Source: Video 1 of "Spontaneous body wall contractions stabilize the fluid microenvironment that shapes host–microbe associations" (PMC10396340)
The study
The authors film the freshwater polyp Hydra, which is known to contract its body wall spontaneously while attached to a surface. They measure its movements and the water flow around it, model chemical transport to its surface, and examine the bacteria living on its outer layer.

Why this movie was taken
It is part of the basic description of body kinematics, covering rest (inter-contraction time) and spontaneous contractions. The methods name Hydra vulgaris strain AEP; no treatment is mentioned for this movie. It is an edited greyscale side view with explanatory text; no fluorescent marker is mentioned. Labels point to the mouth and tentacles (top) and the foot (bottom). Scale bar 1 mm. A graph near the end plots relative body length (0 to 1, with small silhouettes of the body shape) against time (0 to 60 min), with contraction events marked in magenta. Frame interval and playback speed are not stated for this movie.

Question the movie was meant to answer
How do the body, head and foot of an attached polyp move over time, at rest and during contractions?

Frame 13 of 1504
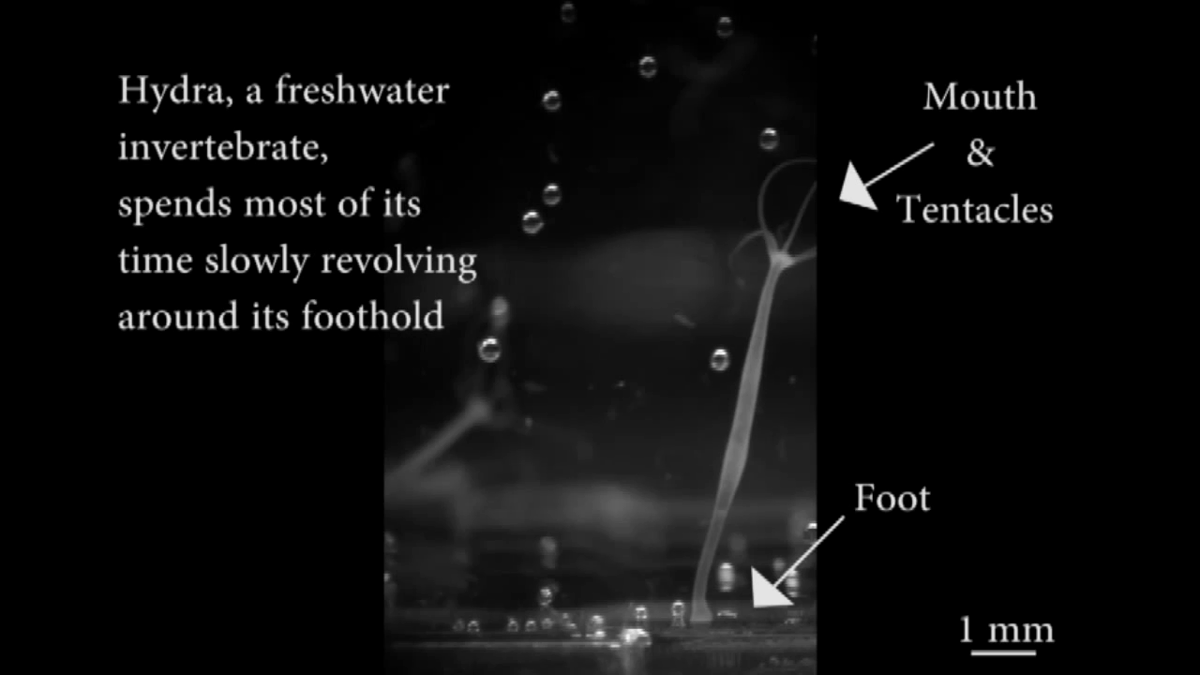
This Hydra polyp is resting, stretched into a thin column about 5.8 mm long, with its foot fixed to the substrate and its head held far out in the water. The basal disc flares where it meets the surface. In Hydra generally, its gland cells secrete the adhesive that anchors the animal. Above the narrow peduncle, the column widens into the gastric region and then tapers to the head, where thin, extended tentacles ring the mouth.

From other work, the wall is two epithelial layers separated by elastic mesoglea. Ectodermal muscle processes run lengthwise and shorten the body, while endodermal ones run around it and, by squeezing the fluid-filled gut, help lengthen it. Nerve nets pace both, and rhythmic bursts in one ectodermal circuit drive spontaneous contractions (PMC7452734).

The slim column and long tentacles suggest that the longitudinal muscle is largely relaxed. The whole body leans to one side of the foot and curves gently near its base, which fits the captioned slow revolution, although one frame cannot show motion. A second polyp, out of focus behind, is also extended.

The movie will test how far head, body and foot each move during rest and contraction, which matters because such movement could stir the water bathing the bacteria on the ectoderm's outer coat.

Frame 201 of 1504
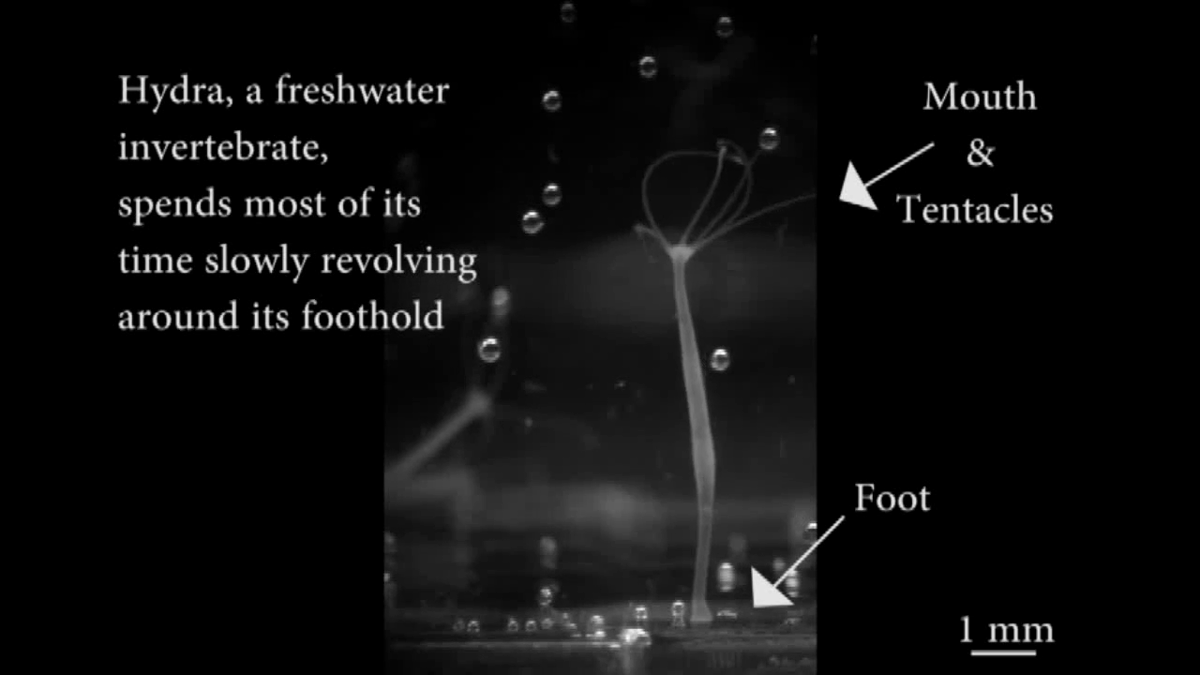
The polyp is sweeping its head through the water while its foot stays anchored, which supports the resting "slow revolution" suspected earlier. The column swings from its lean through upright to a slight tilt the other way. This carries the mouth about 1.6 mm sideways, slowly at first and then faster, while the basal disc stays in place. Body length hardly changes, so this is bending rather than a contraction. A single side view cannot separate a true circling path from a side-to-side sway.

The peduncle is now nearly upright and the gastric column angles away above it, so the bend is spread along the body. Probably the longitudinal ectodermal muscle is slightly more active on one flank than the other, unlike the all-round shortening of a contraction. Passive drift seems less likely, since the neighbouring polyp barely moves.

The tentacles stay long and travel with the head, probably sampling new water for prey. Displacement is greatest at the head and falls towards the foot.

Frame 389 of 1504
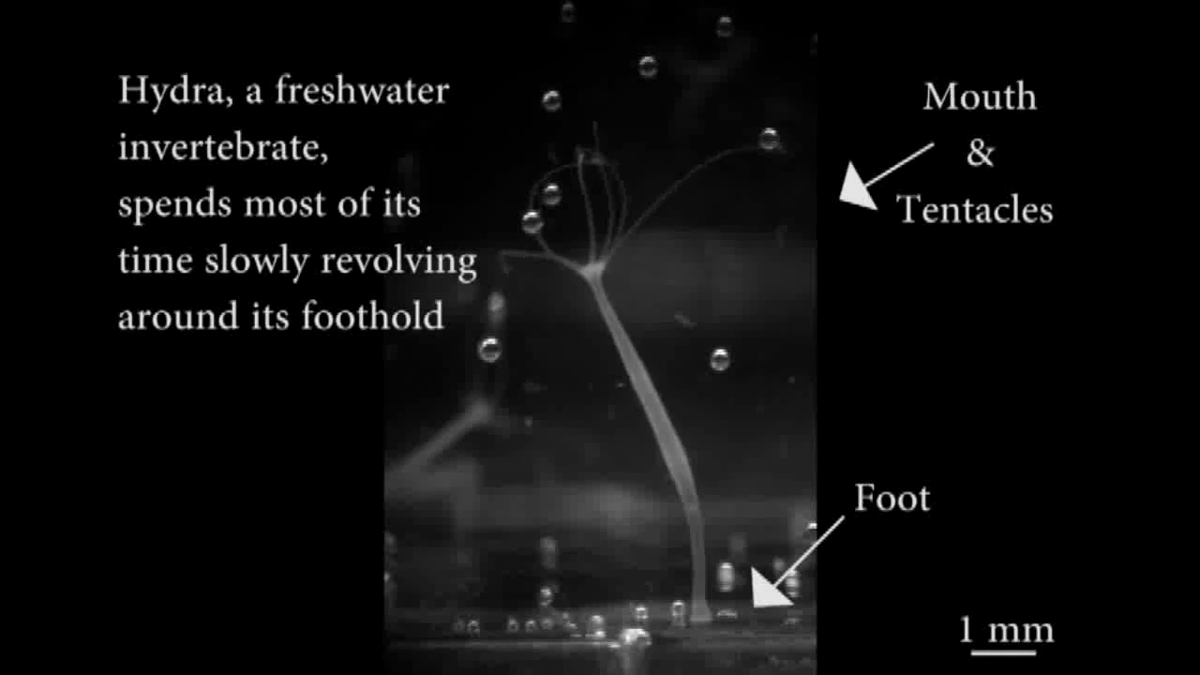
The polyp keeps bending the same way, carrying its head another 1.3 mm or so sideways while the basal disc holds its place. The sweep is steady at first, then slows. Body length stays near 5.7 mm, so no contraction has begun; the head dips slightly because the column is tilting.

The bend is now concentrated low, where the peduncle meets the gastric region. The peduncle stays almost upright, while the column above leans about 25° and remains fairly straight, so this zone acts as a hinge. Probably the longitudinal ectodermal muscle is more active on the leaning side there, while pressure in the gut keeps the upper column stiff. Sagging under gravity could contribute, but the slowing gives no sign of runaway toppling.

Most tentacles turn with the head. One reaches farther out on the leading side, while a long one arches back behind, so the crown still spans a wide volume of water. The path remains compatible with either revolving or swaying.

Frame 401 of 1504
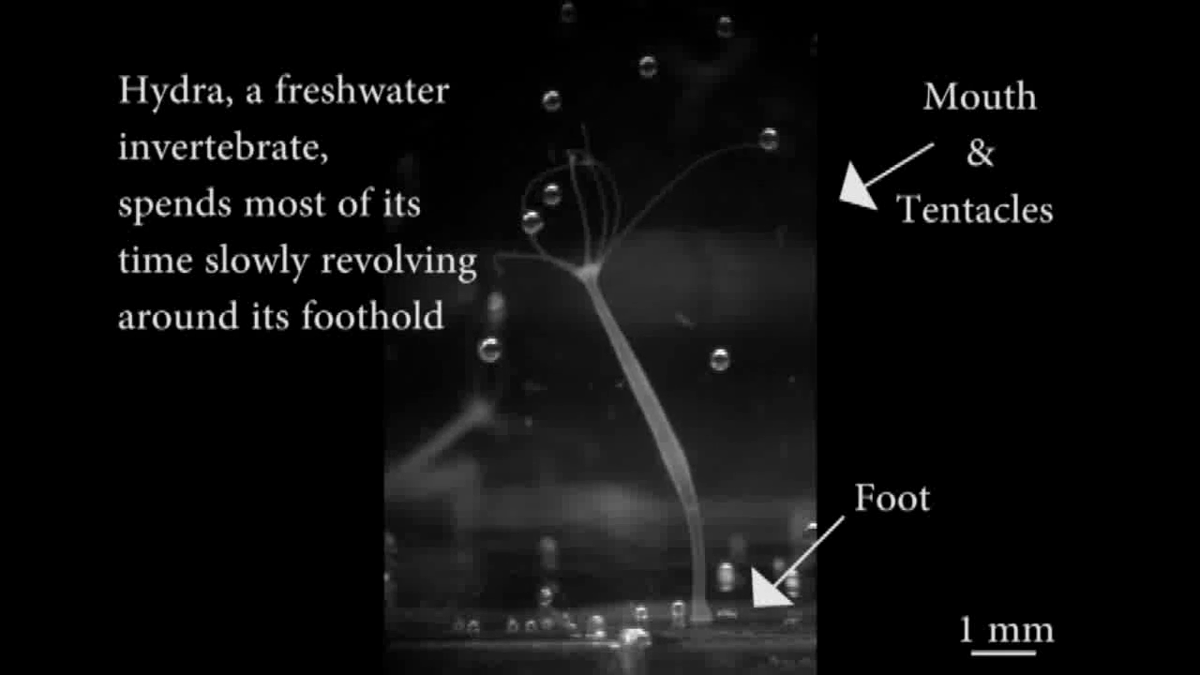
The polyp is still in its resting sweep, creeping a little farther in the same direction. The head moves about 0.07 mm sideways and sinks only about 0.02 mm, while the foot stays put and the peduncle remains nearly upright. Over this short interval, the head's sideways pace is about three-quarters of its average during the previous sweep, which fits the slowing noted before. The column keeps its length and width, so the longitudinal muscle is not contracting all round. Probably the slight muscle imbalance across the low bend is simply being held, with gut pressure keeping the upper column straight.

The tentacles shift the same way, and their outer parts move about 0.1 mm, farther than the head. They keep their arched shapes, so most of this is probably the crown being carried and tilted by the column, perhaps with some bending of their own. There is no sign of tentacle shortening or of a reversal yet.

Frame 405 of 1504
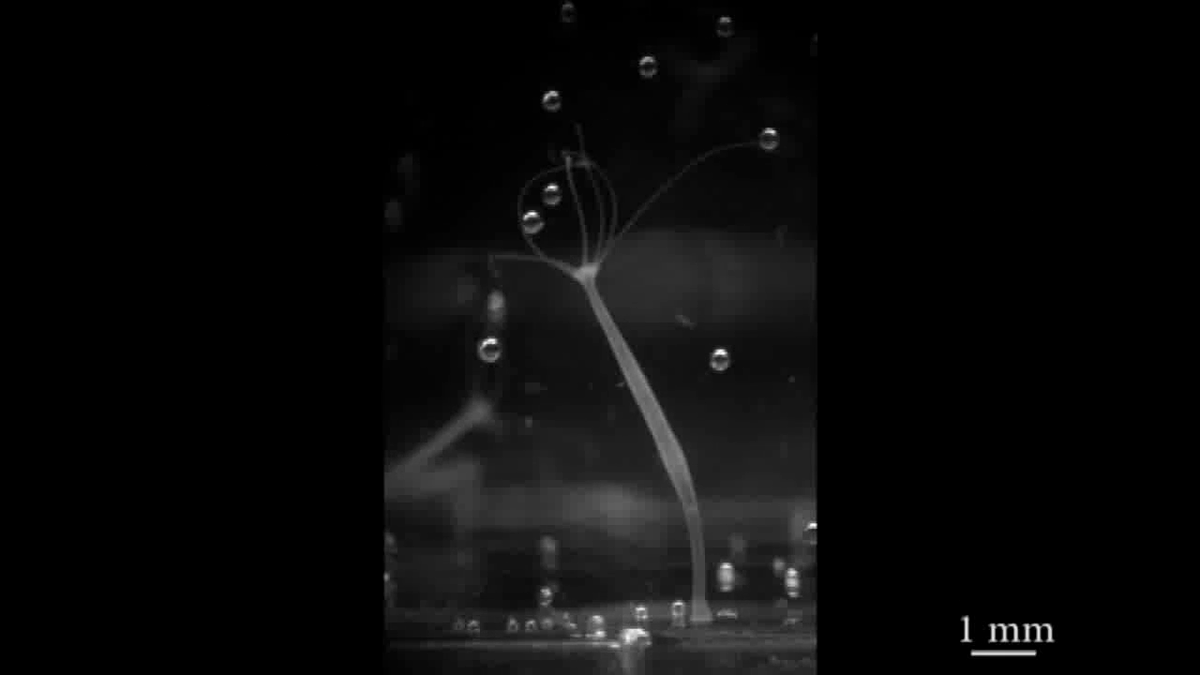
The polyp is still in its resting sweep, with no contraction starting. The head creeps only about 0.03 mm farther in the same direction and dips very slightly, while the basal disc stays in place and the column keeps its length and width. The head's pace matches that of the preceding short interval, so nothing suggests that the slowing seen earlier is leading to a stop or reversal.

The low bend is unchanged, so the polyp is probably still holding a mild difference in longitudinal muscle tone between its flanks.

The tentacles remain fully extended. Those near the middle of the crown shift by roughly 0.04 mm, again slightly more than the head, whereas the visible outer part of the long trailing tentacle moves less. That tentacle may be lagging in the water as its base is carried away, or bending on its own; its tip is hard to see beside a bubble.

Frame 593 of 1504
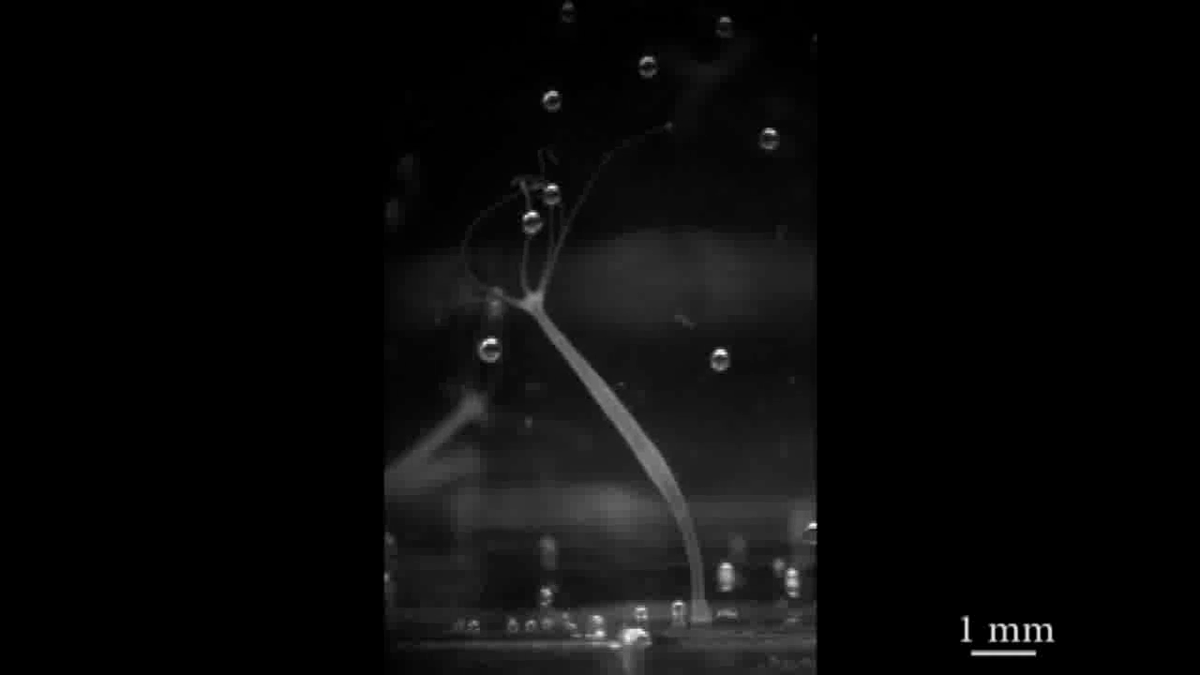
The polyp continues its resting bend, lowering its head farther to the same side while the foot stays anchored and the column holds about 5.7 mm. The mouth moves roughly 0.8 mm sideways and 0.4 mm down, fairly steadily until it slows late in the interval. Unchanged length means one flank is probably shortening or holding tone while the other is stretched, rather than the longitudinal muscle firing all round.

The upper column now leans about 40°, up from slightly under 30°, and stays almost straight. Below it, the hinge described earlier has become a smoother curve that reaches into the upper peduncle, so more of the lower body wall shares the bend. Gravity may help, but slowing as the lean grows suggests that active tone or wall stiffness limits the fall.

The trailing tentacle now turns with the crown by a similar angle, so its earlier stillness was at most a brief lag. The leading tentacle passes across a bright blurred object, but its hooked tip shows faintly beyond it, still about 1.5 mm from the head, so it has not retracted.

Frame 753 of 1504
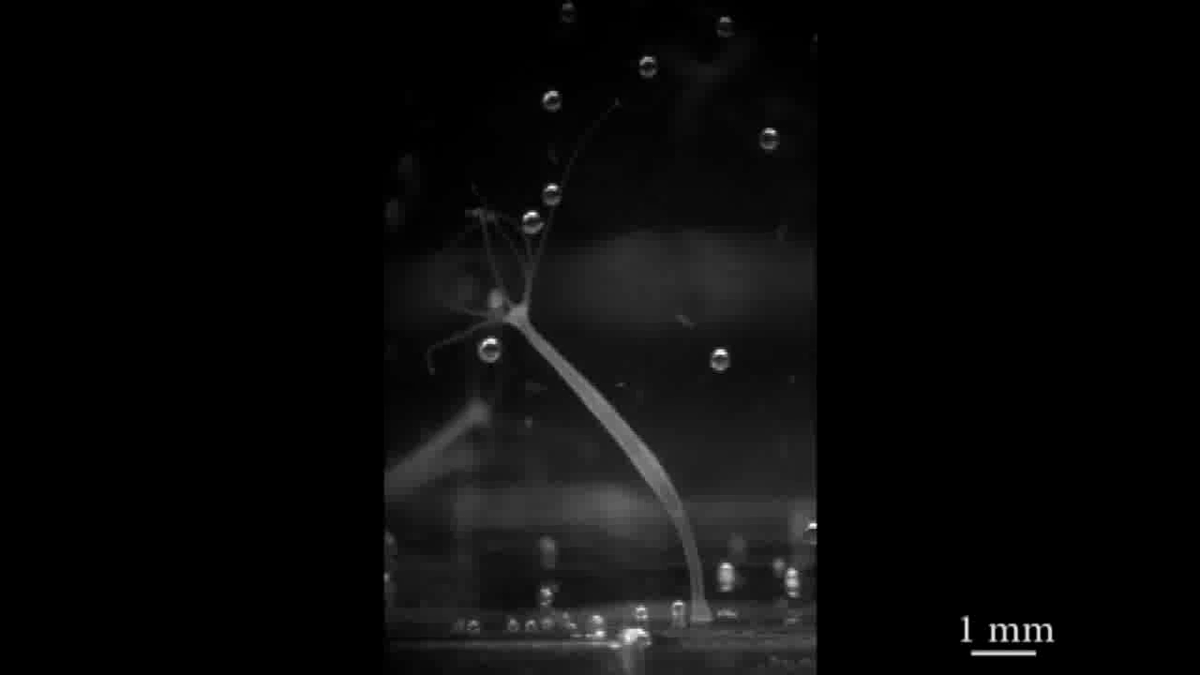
The polyp is still bending the same way without contracting, but the sweep has slowed to a creep. The mouth moves only about 0.2 mm sideways and 0.2 mm down, at roughly 40% of its previous pace. The basal disc stays fixed and the column keeps its length of about 5.7 mm, so there is no sign of all-round longitudinal shortening.

The bend deepens slightly without changing its form. The body above the peduncle leans a few degrees more, to about 45° in the upper column, which stays nearly straight, while the curvature remains in the lower half. Probably the same one-sided longitudinal tone is being held or raised a little there. With no new curl near the head, a slow sag under gravity would fit about as well.

The crown turns with the upper column, carrying the long trailing tentacle's tip about 0.9 mm without obvious shortening. The hooked leading tentacle comes clear of the blurred object beside it with its reach still about 1.5 mm, so it has been carried along with the head rather than extended or retracted.

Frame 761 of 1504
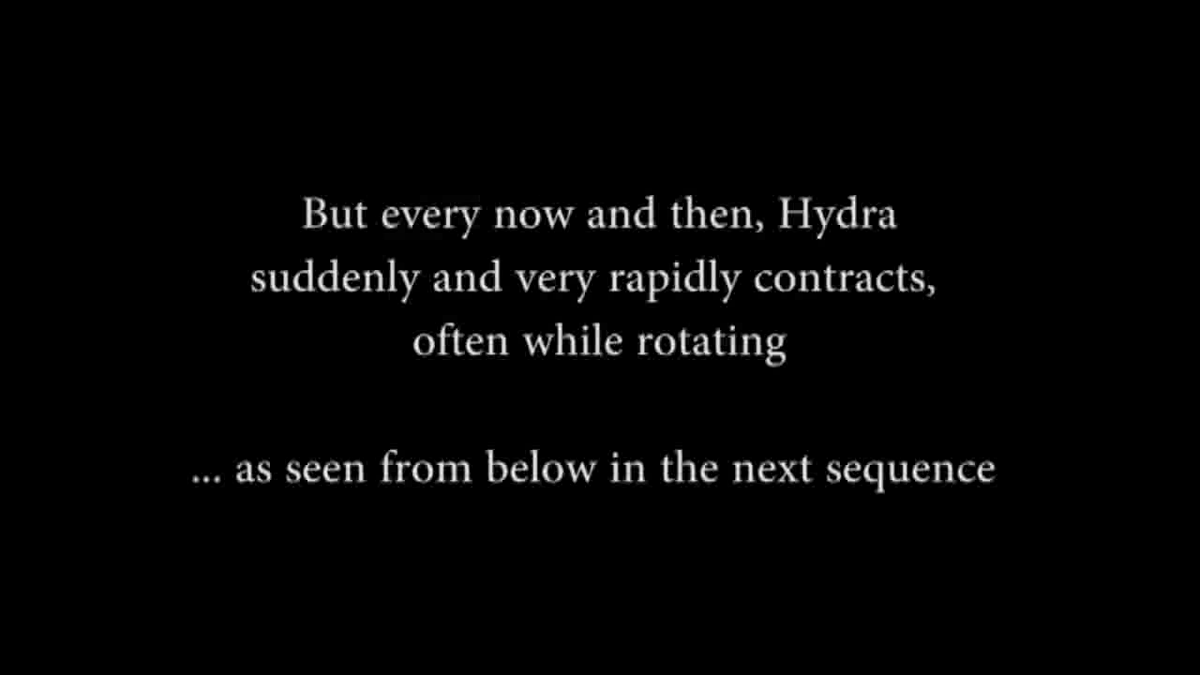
No polyp is visible now: the resting sequence has given way to a caption, so the animal's last seen state is still extended, bent and uncontracted. Across that whole clip, the polyp moved its head by bending a column of nearly constant length over a fixed foot.

The caption says that Hydra now and then contracts suddenly and very rapidly, often while rotating. From other work, such contractions come from bursts in an ectodermal nerve circuit that excite longitudinal muscle all round the column, shortening it as a whole. Rotation would need some additional asymmetry, perhaps uneven muscle activity around the body or a twist as it shortens and re-extends; this is a guess.

The coming view from below should reveal turning about the foot, which the side view could not separate from swaying. The cut means that any new posture cannot be read as the outcome of this bend.

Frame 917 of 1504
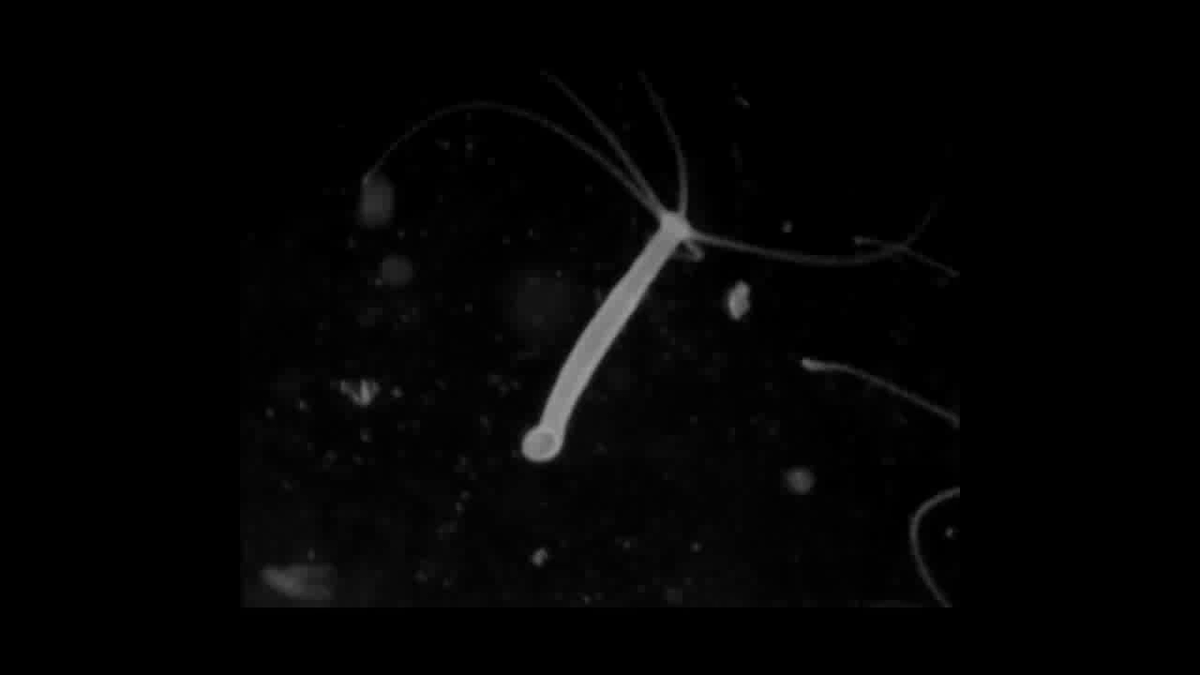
The polyp in this new view from below is still extended but appears to be just starting its contraction: the column begins to shorten in the clip's first frames, so no resting stretch is shown before it. The cut means it may not be the animal, or the moment, of the earlier clip. Its basal disc is now seen nearly face-on as a rounded pad with a bright rim, and the column reaches away to one side, about nine times as long as it is wide. Because the body is tilted relative to this view, its true length may be greater.

The thin column and tentacles, the longest of which outreach the body, suggest that the longitudinal muscle was relaxed until now, with fluid pressure in the gut probably helping hold the wall out. The gentle curve above the foot fits mild uneven tone between flanks. One short, hooked tentacle beside the head may be curled, or simply pointing along the line of sight.

The column's direction around the disc now provides a reference: rotation could swing the head around this fixed point or twist the crown about the body's own axis, whereas contraction should draw the head toward the foot.

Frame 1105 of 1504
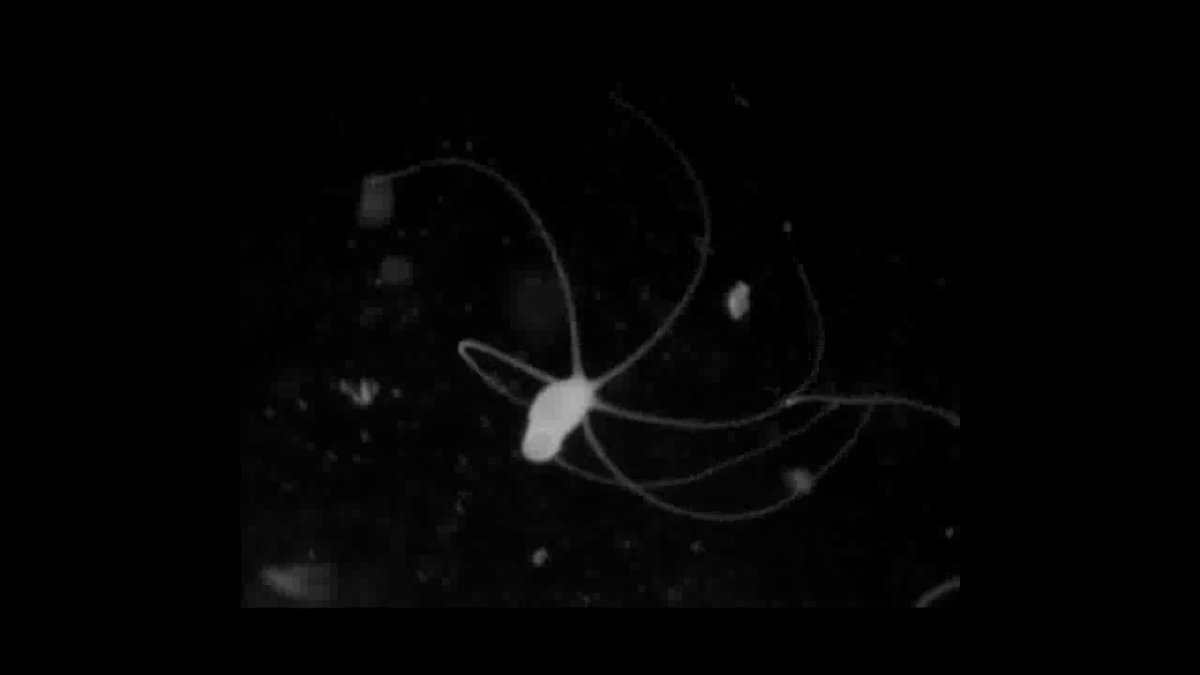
The polyp contracts in two distinct steps, pulling its head toward its fixed foot until the column is about a third of its starting apparent length. It first shortens to roughly half, ever more slowly, and almost pauses. Then it abruptly loses about another 30% of its remaining length in a fraction of the time. The gastric region widens by about 60–70% and brightens. Length lost and width gained roughly balance, as expected if a fluid-filled tube really shortens rather than merely tilts. From other work, contraction bursts are volleys of nerve pulses (PMC8324302), and both muscle layers become active in fast contractions (PMC10942621), so each step may reflect one or more pulses, with longitudinal ectodermal pull winning.

The crown also turns, carrying tentacle bases clockwise around the head, as seen from the foot, by roughly 40° to 110°. It turns faster again during the second step, so twist and shortening are probably linked. The column's direction changes by less than 10°, so this is a twist about the body's own axis. Slight helical asymmetry in muscle pull is one guess; changing tilt could exaggerate the turn.

The tentacles stay long, suggesting that they are not contracting with the column. They curve as some tips lag, probably from water drag.

